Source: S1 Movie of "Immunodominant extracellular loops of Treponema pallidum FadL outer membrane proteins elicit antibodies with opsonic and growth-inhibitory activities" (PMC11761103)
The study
The authors grow the syphilis spirochete Treponema pallidum subsp. pallidum (TPA) in vitro with rabbit epithelial cells (Sf1Ep) in TpCM-2 medium under low oxygen. They add heat-inactivated sera, so that active complement is absent, and test what antibodies do to the bacteria without phagocytes.

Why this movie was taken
It shows TPA, Nichols strain, after seven days of culture with 10% immune rabbit serum (IRS), from rabbits infected with TPA and shown to be immune; the text points to the serum of rabbit 112. A companion movie shows 10% normal rabbit serum. At harvest, supernatant and trypsin-released bacteria were collected; which fraction is filmed is not stated. Single-panel darkfield microscopy, greyscale, no stain or fluorescent marker: anything that scatters light looks bright on a dark background. 337 frames; frame interval, duration and scale are not given, and no clock or scale bar is visible in the frames supplied.

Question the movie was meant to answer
After seven days with immune serum, what are the number, shape and movement of the spirochetes, and what else is in the field?

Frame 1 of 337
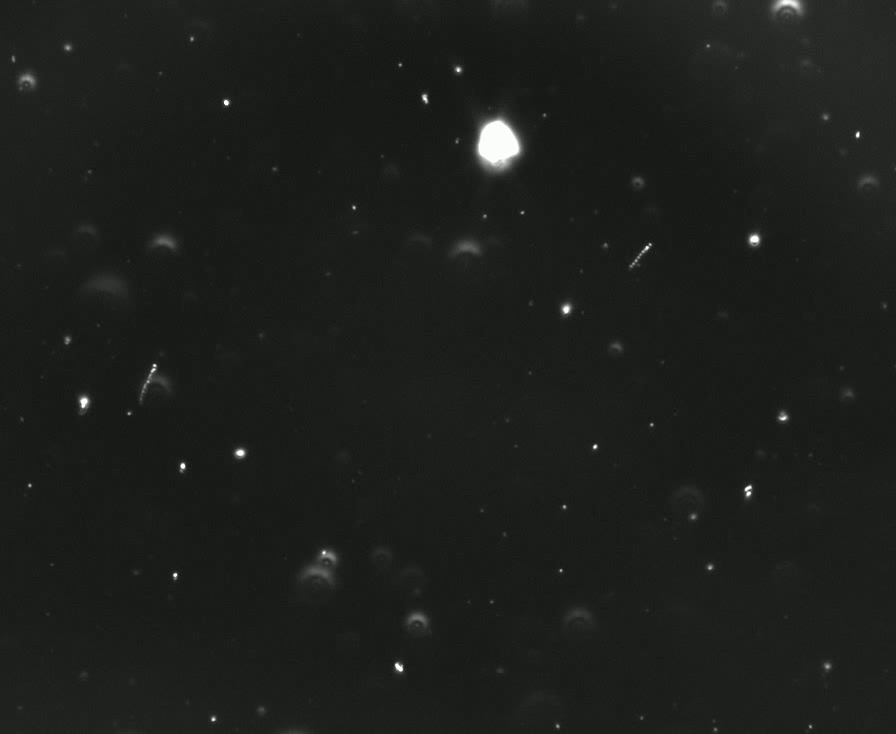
Treponema pallidum is a thin, wave-shaped spirochete that swims by rotating flagella enclosed in its periplasm, between the outer membrane and the cell cylinder. Known work shows that its fragile outer membrane lacks lipopolysaccharide and exposes few proteins, so antibodies have sparse targets; it also depends on host nutrients, and in culture multiplies slowly, attached to Sf1Ep cells. Here the bacteria spent seven days with immune rabbit serum lacking active complement and without phagocytes, so the experiment asks whether antibody binding alone can limit growth, attachment, membrane integrity or motility.

In this frame, only two treponemes can be identified with confidence, well apart and not clumped together. Each keeps an elongated body with a regular row of bright beads, where successive turns of the cell wave scatter light, so the helical form survives in both; one is nearly straight, the other slightly curved. That argues against gross collapse of these two cells, but shape alone does not show viability, and one still cannot show motility. Scattered particles far outnumber them and are probably host-cell debris, vesicles or serum aggregates, though bacterial remnants are possible. The large, saturated body may be a detached Sf1Ep cell or fragment. The low count suggests poor growth, but needs the normal-serum comparison.

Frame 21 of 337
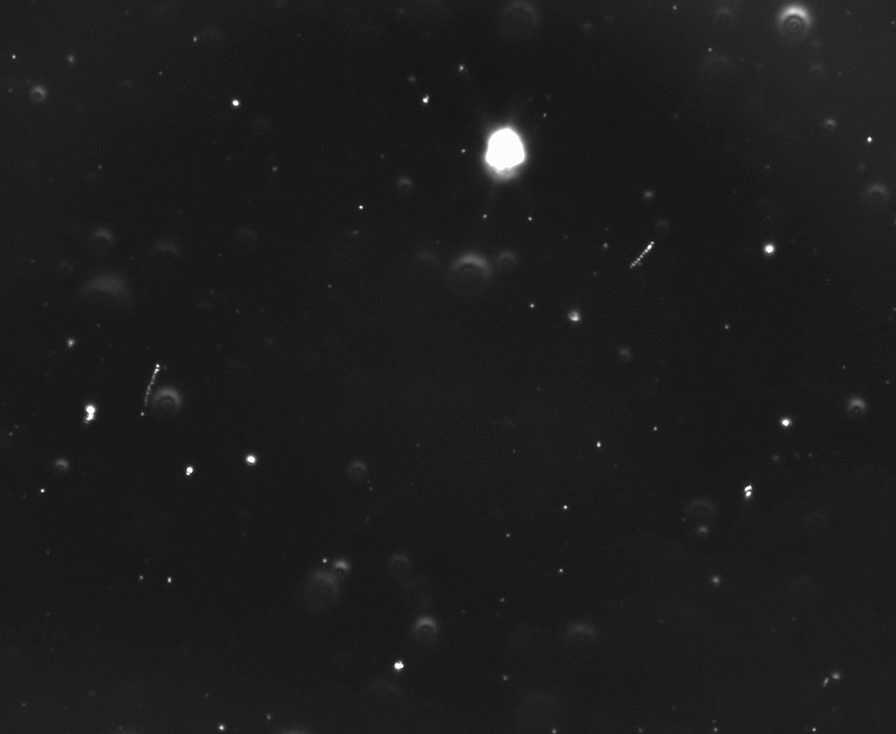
Both treponemes behave like passive rods in a slow layer of fluid. Most free particles, including the probable host-cell body, are carried past them, and neither cell swims across the field. A few specks are truly fixed, probably to the glass, but the two cells jiggle from frame to frame as those specks do not, so anchoring is unlikely; slower flow at their depth is enough. The cell nearer the large body tilts slightly steeper, then swings back past its starting angle, as Brownian rotation would make it. Its beads keep their places along the body, so no wave is seen travelling down it and the flagella give no visible sign of work.

A tiny particle sits on this cell's flank, about a quarter of its length from the lower end, and moves with it throughout. It could be a membrane bleb, a vesicle or stuck debris. The other cell drifts by about a tenth of its length while a free speck passes its lower end. Neither cell fragments, rounds up or joins the other, though surface antibody and subtle membrane damage cannot be seen in darkfield.

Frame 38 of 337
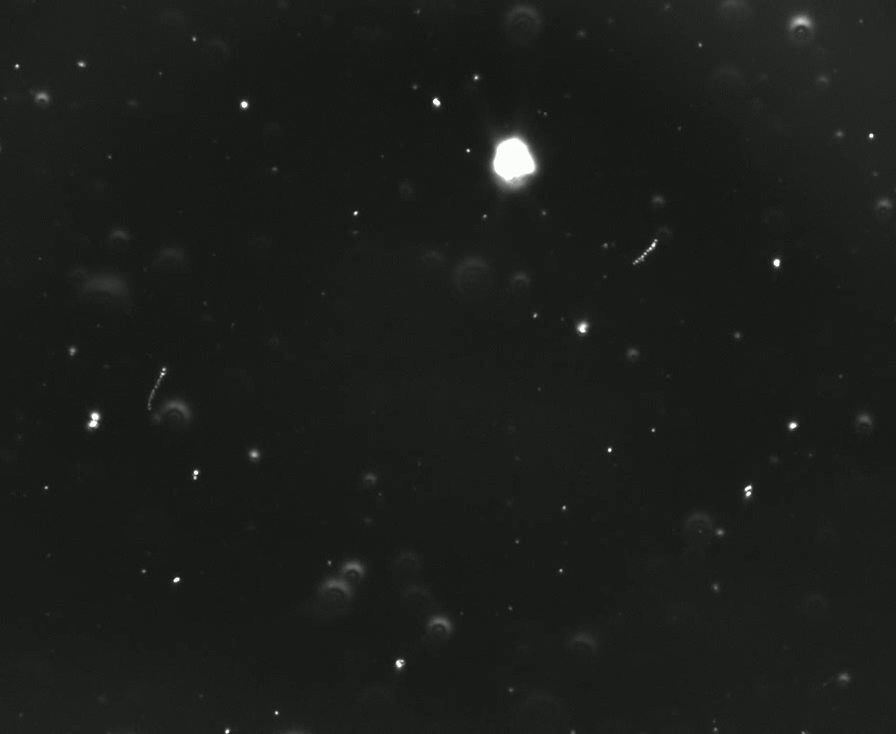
The two treponemes move differently in the same weak flow. The one farther from the large body drifts along with the particles around it, by roughly an eighth of its length, and this displacement is not evidence of swimming.

The treponeme nearer the large body first tips to a shallower angle, then recovers and shifts by about a seventh of its length toward its upper end, slightly against the flow. Its body also looks a little more bowed. A shift this small fits Brownian motion of a free rod; a brief flagellar push would look similar, but the bead row does not travel along the body as a working wave should. The small particle on its flank keeps its place, so it is probably bound to the cell.

Both cells keep their bead rows, and no other clear treponemes appear, so they remain structurally intact but show no sustained travel of their own.

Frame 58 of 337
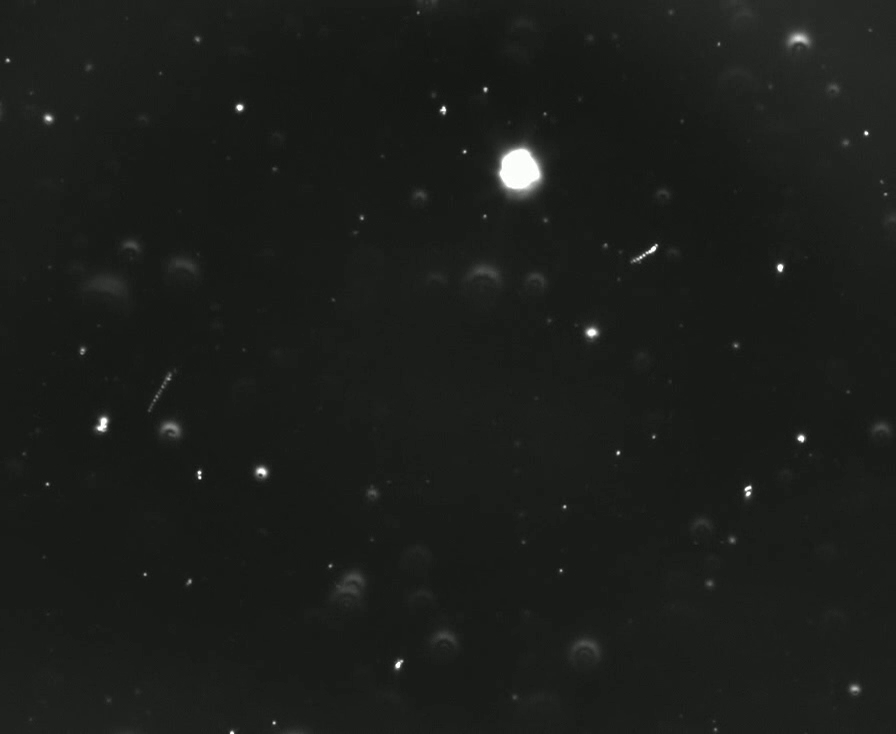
Both treponemes turn gradually while drifting little, as passive rods do under Brownian motion and weak flow. The cell farther from the large body swings its upper end downstream while its lower end moves much less, and its curve straightens. Its centre still drifts downstream, by about a tenth of its length, so it has not been caught on the glass.

The cell nearer the large body tips progressively shallower, by about ten degrees, around an almost fixed lower end. Its upper beads look brighter and partly merged, perhaps because the wave has turned or that end has changed focus. The particle on its flank is lost from view at times, which the same turn or merging would explain.

Neither swing needs a tether or flagellar work: each is slow and small, and neither body flexes repeatedly as it turns. The two cells stay slender and unclumped, so antibody exposure has not visibly collapsed the cell body.

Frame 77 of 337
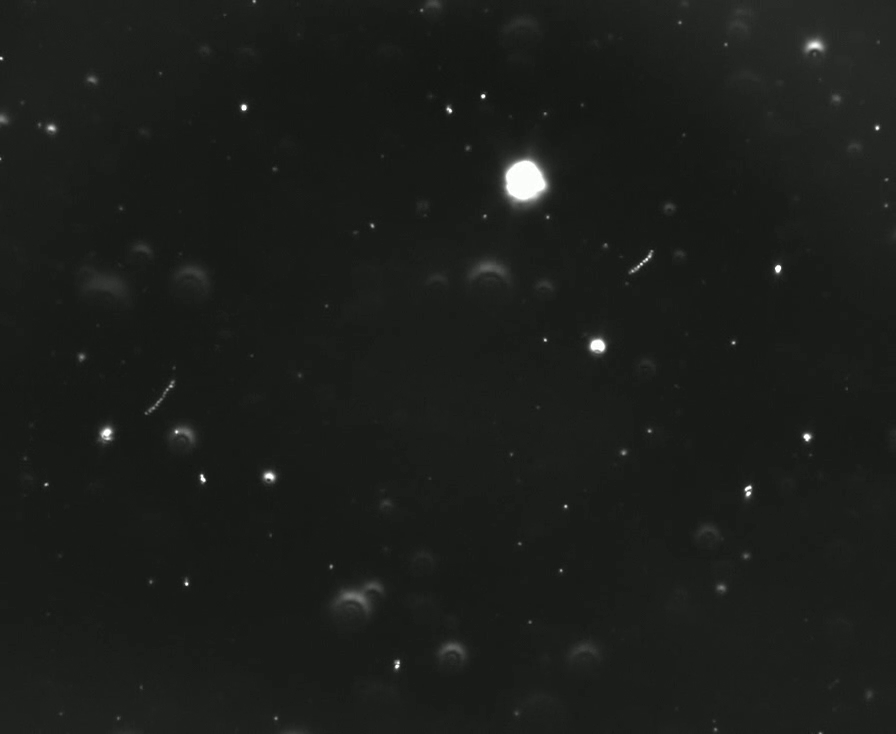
The treponeme nearer the large body reverses its tilt, becoming steeper mainly by dropping its lower end, then holds that angle while the whole cell shifts by about a quarter of its length. Nearby stationary specks stay put. The shift follows the flow downward but not its sideways component, and runs partly along the cell's own axis. A free rod diffuses more easily along its axis than across it, so Brownian motion on top of drift could explain this; there is no sustained run to suggest thrust.

The farther treponeme turns about ten degrees shallower as its upper end swings downstream around a nearly fixed lower end, and its body bends slightly again, slowly, as a flexible cell might in flow.

The nearer cell's merged upper beads separate again, with the tip briefly hooked, so the brightening was probably a change in orientation or focus rather than lasting damage. Both cells keep their helical form.

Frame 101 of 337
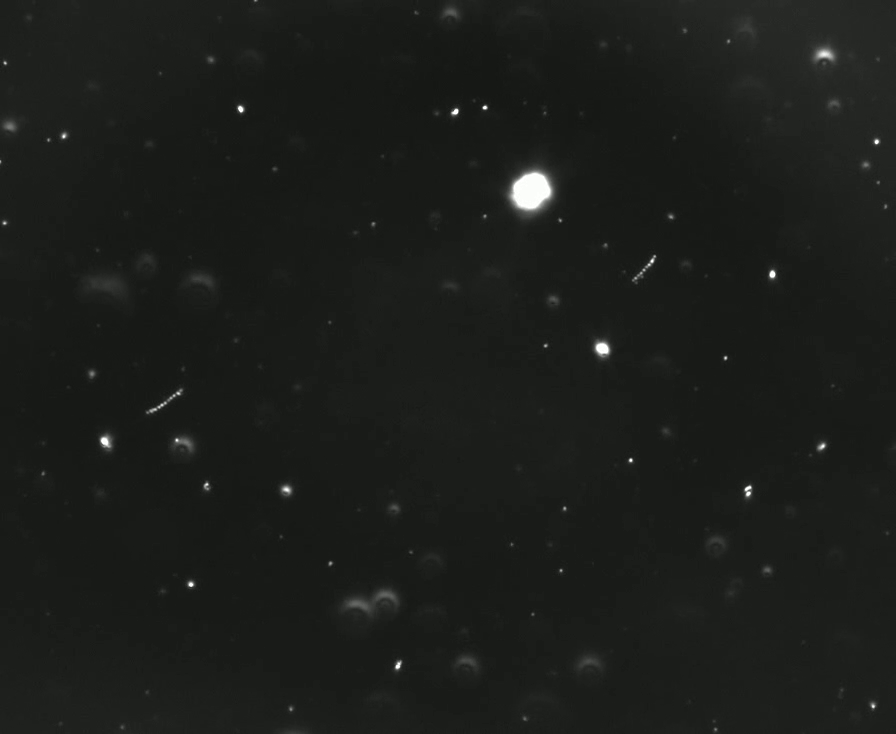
The farther treponeme turns passively: its lower end stays almost in place while its upper end swings downstream, slowly at first and mostly in the second half of the interval, for about 17 degrees. Its bow loosens and returns slightly as it turns. Drift and Brownian rotation of a free, flexible rod would account for this without flagellar thrust.

The nearer treponeme steepens in the opposite sense. Both its ends move downstream, the lower one about twice as far as the upper, and later it tips back slightly. Nearby free particles do not all drift the same way, probably because they lie at different depths, so this small shift cannot be assigned to swimming. A free speck drifts up to its lower tip late in the interval, while the older particle on its flank is seen again at its former site, again about a quarter of the way along the body. That persistence suggests real binding or a bleb.

Both bead rows are distinct and keep their positions along the body. The wave persists but does not travel, which shows preserved architecture and gives no sign of working motors.

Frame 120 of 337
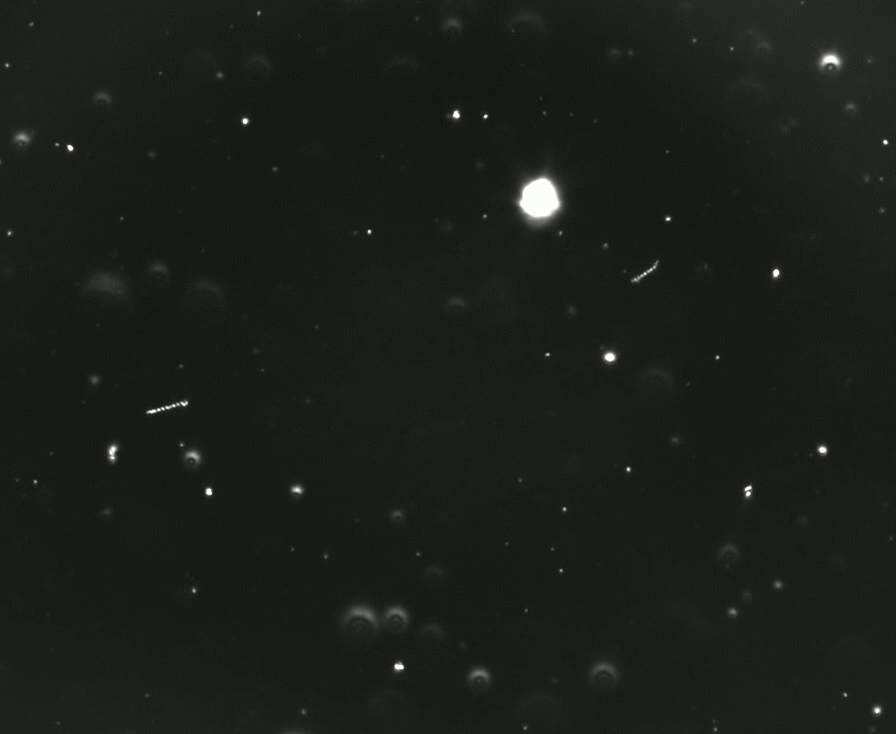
Both treponemes now turn the same way, each swinging its upper end down with the main drift while its lower end stays nearly in place. The nearer cell turns first, by about ten degrees early in the interval, and then holds its shallower angle. The farther one turns almost 20 degrees, most of it in the middle, and ends close to horizontal. Weak flow and Brownian rotation could turn both without any attachment. Neither shows the continued turning, flexing or net travel expected from sustained flagellar drive.

The free speck that reached the nearer cell's lower tip slides along its flank and is gone from it by the end, so a brief meeting is not binding; the particle that stays with the flank behaves differently.

The cell's tip curves slightly and its lower beads brighten and partly merge. A compact drifting particle below it also dims and recovers, so brightness changes alone do not show that the wave is rotating. Both cells remain slender and helical, with no fragmentation or clumping.

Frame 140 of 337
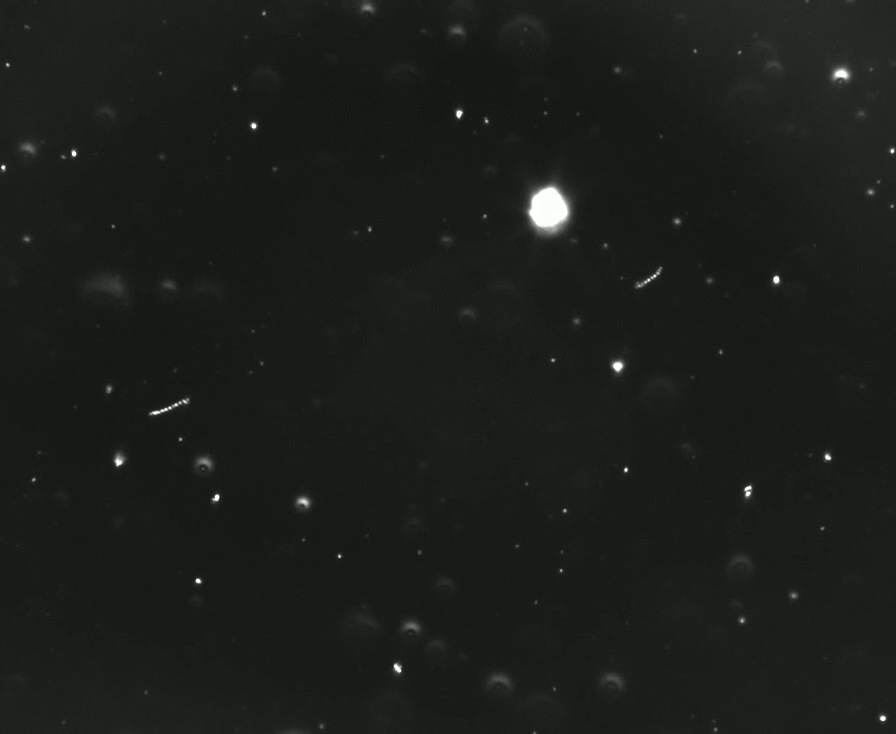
The treponeme nearer the large body drifts downstream while rocking. Early on, its upper end swings down around a nearly fixed lower end, reaching its shallowest angle so far; then the lower end drops, restoring most of the original tilt. The cell shifts by about a sixth of its length with the main drift, about half as far as the large body, while a nearby stationary speck stays put. A turn that reverses under steady flow is what Brownian rotation of a free rod produces.

The farther treponeme tips back the other way by about eight degrees, pivoting near its middle: its upper end rises slightly against the drift while its lower end sinks by a similar amount. Steady flow on a rod held at one end would not do this, but free Brownian rotation would. Neither cell swims away, and both retain slender, beaded bodies, so their helical architecture persists despite immune serum.

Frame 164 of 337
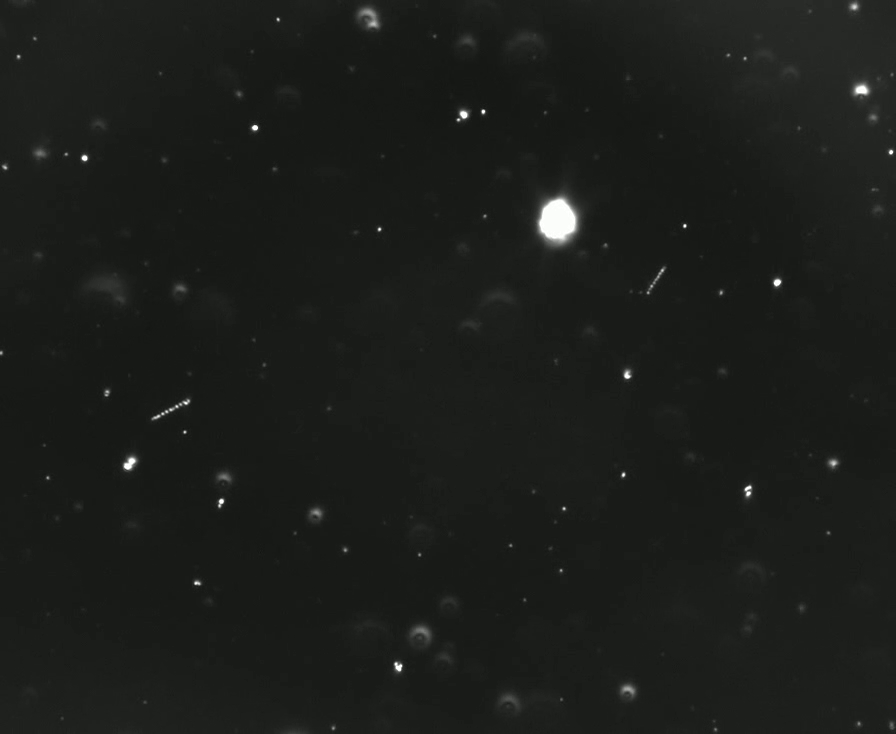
Both treponemes steepen as their lower ends swing downstream and their upper ends move less. The nearer cell turns steadily by roughly 20 degrees, its lower end crossing and dropping with the drift while nearby stationary specks keep their places; its centre still moves about a quarter of its length, mostly sideways with the flow. The farther cell does the same more weakly, its lower end dropping by about a tenth of its length. The steadier end was the lower one earlier, and a pivot that changes ends so freely is better explained by an unattached rod turning by Brownian motion than by a fixed contact.

These turns need no flagellar work, and neither cell makes a run of its own. The nearer cell's body straightens as it turns, keeping its length and evenly spaced beads, so its bend was reversible, not a lasting deformation. The faint free specks by its lower end cannot be read as shed fragments, since at least one was already close by and moves with the drift.

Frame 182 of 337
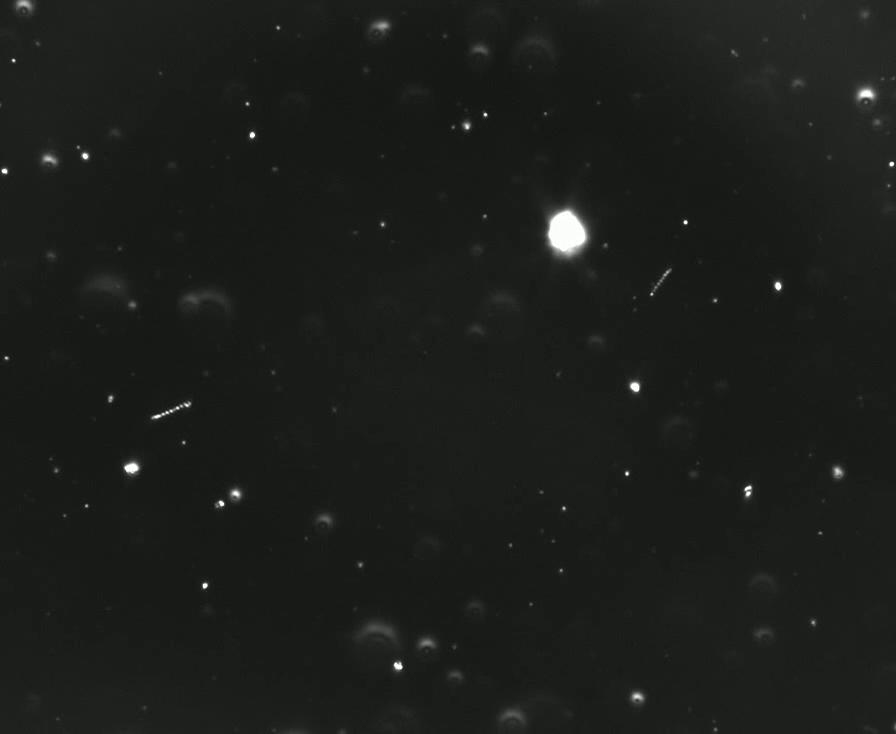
Both treponemes still rock and drift without swimming. The nearer cell becomes shallower by several degrees early on, as its upper end moves with the drift, then recovers most of its tilt as its lower end follows. Its centre moves by about an eighth of its length, roughly a third as far as the large body, while fixed specks stay put. Slow drift and Brownian rotation would explain this.

The farther cell turns slightly shallower, its upper end dropping while its lower end barely moves. Nearby double particles and the large body also change outline, probably by tumbling, so small rotations here need no flagella.

The two faint specks near the nearer cell's lower end separate, and one drifts away below it, so these are not bound. A third, smaller particle is different: it stays on the flank about a quarter of the way up the body, where one was seen before, but now on the side facing the large body. Probably the cell has rolled about its long axis, slowly enough for passive motion; it could be a bleb or attached debris. Both cells keep their slender beaded bodies, but preserved shape does not establish viability.

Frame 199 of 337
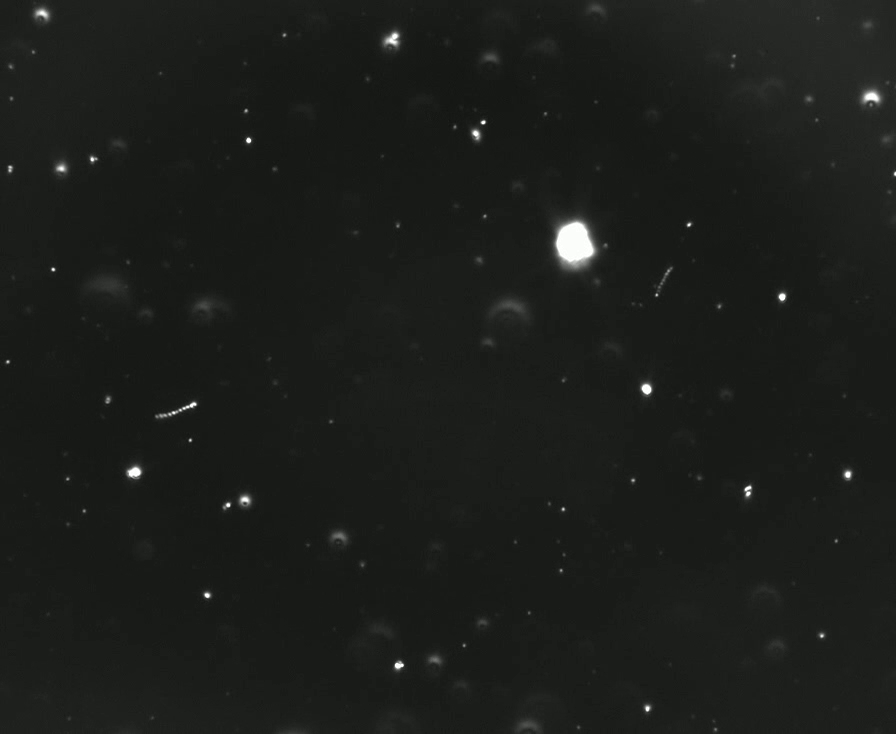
The two treponemes still move as passive rods. The one nearer the large body keeps its upper end almost in place while its lower end swings sideways with the drift, steepening by nearly ten degrees, mostly in the middle of the interval, then easing back slightly. The small particle stays at the same place on its flank, and the beads hold their positions along the body, so the cell is neither rolling continuously nor passing a wave along itself.

The farther treponeme slides by roughly an eighth of its length, largely along its own axis. A swimming spirochete would also advance lengthwise, but a faint speck just below it moves a similar distance in nearly the same direction, so local flow probably suffices. Its body also bows more clearly, with the bead row unbroken, as a flexible cell could under uneven drag. The bend develops slowly and does not oscillate as flagellar flexing would.

Neither cell fragments or joins the other, and no further clear treponemes enter the field, so two structurally intact cells remain without demonstrated swimming.

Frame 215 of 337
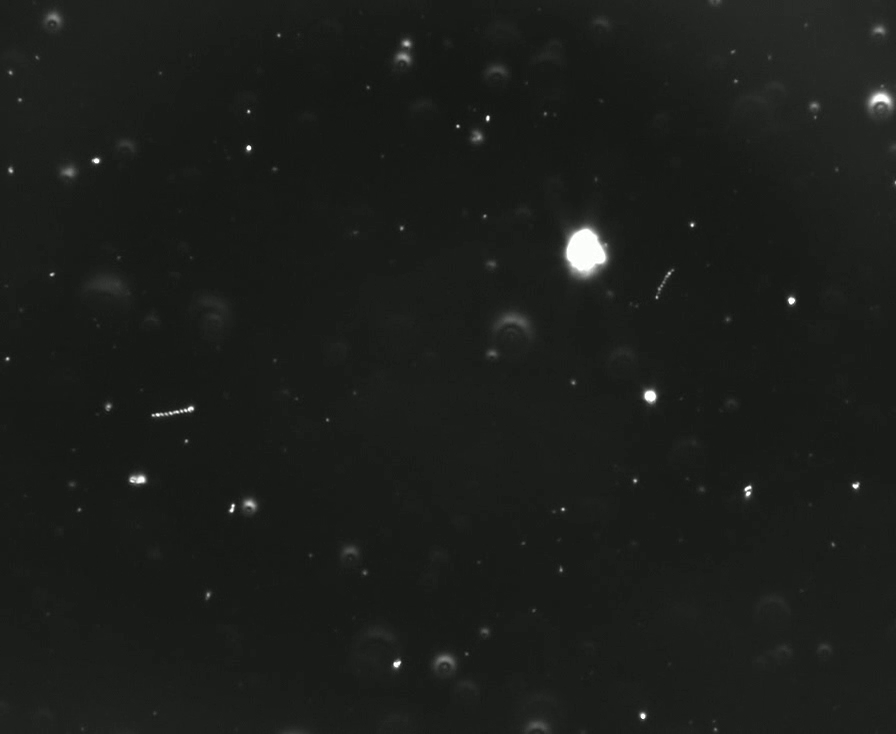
The nearer treponeme rocks instead of turning steadily: it becomes about ten degrees shallower in the first third of the interval, then steepens back almost to where it began, and the whole cell settles slightly downstream. Since the main drift keeps its direction, steady flow does not readily explain this reversal; Brownian rotation does. The large body travels several times farther, probably because it lies in faster fluid. The small flank particle stays with the cell through most of the interval.

The farther treponeme flattens by nearly ten degrees, mostly early, as its upper end drops and its lower end rises slightly. It also slides a little under a tenth of its length lengthwise, against the main drift. This could look like upstream swimming, but the speck just below it shifts the same way by a similar amount, so both are probably carried by a fluid layer at a different depth. Its bow relaxes, so the bend was reversible.

Both bead rows remain unbroken, and neither cell has yet shown a run of its own.

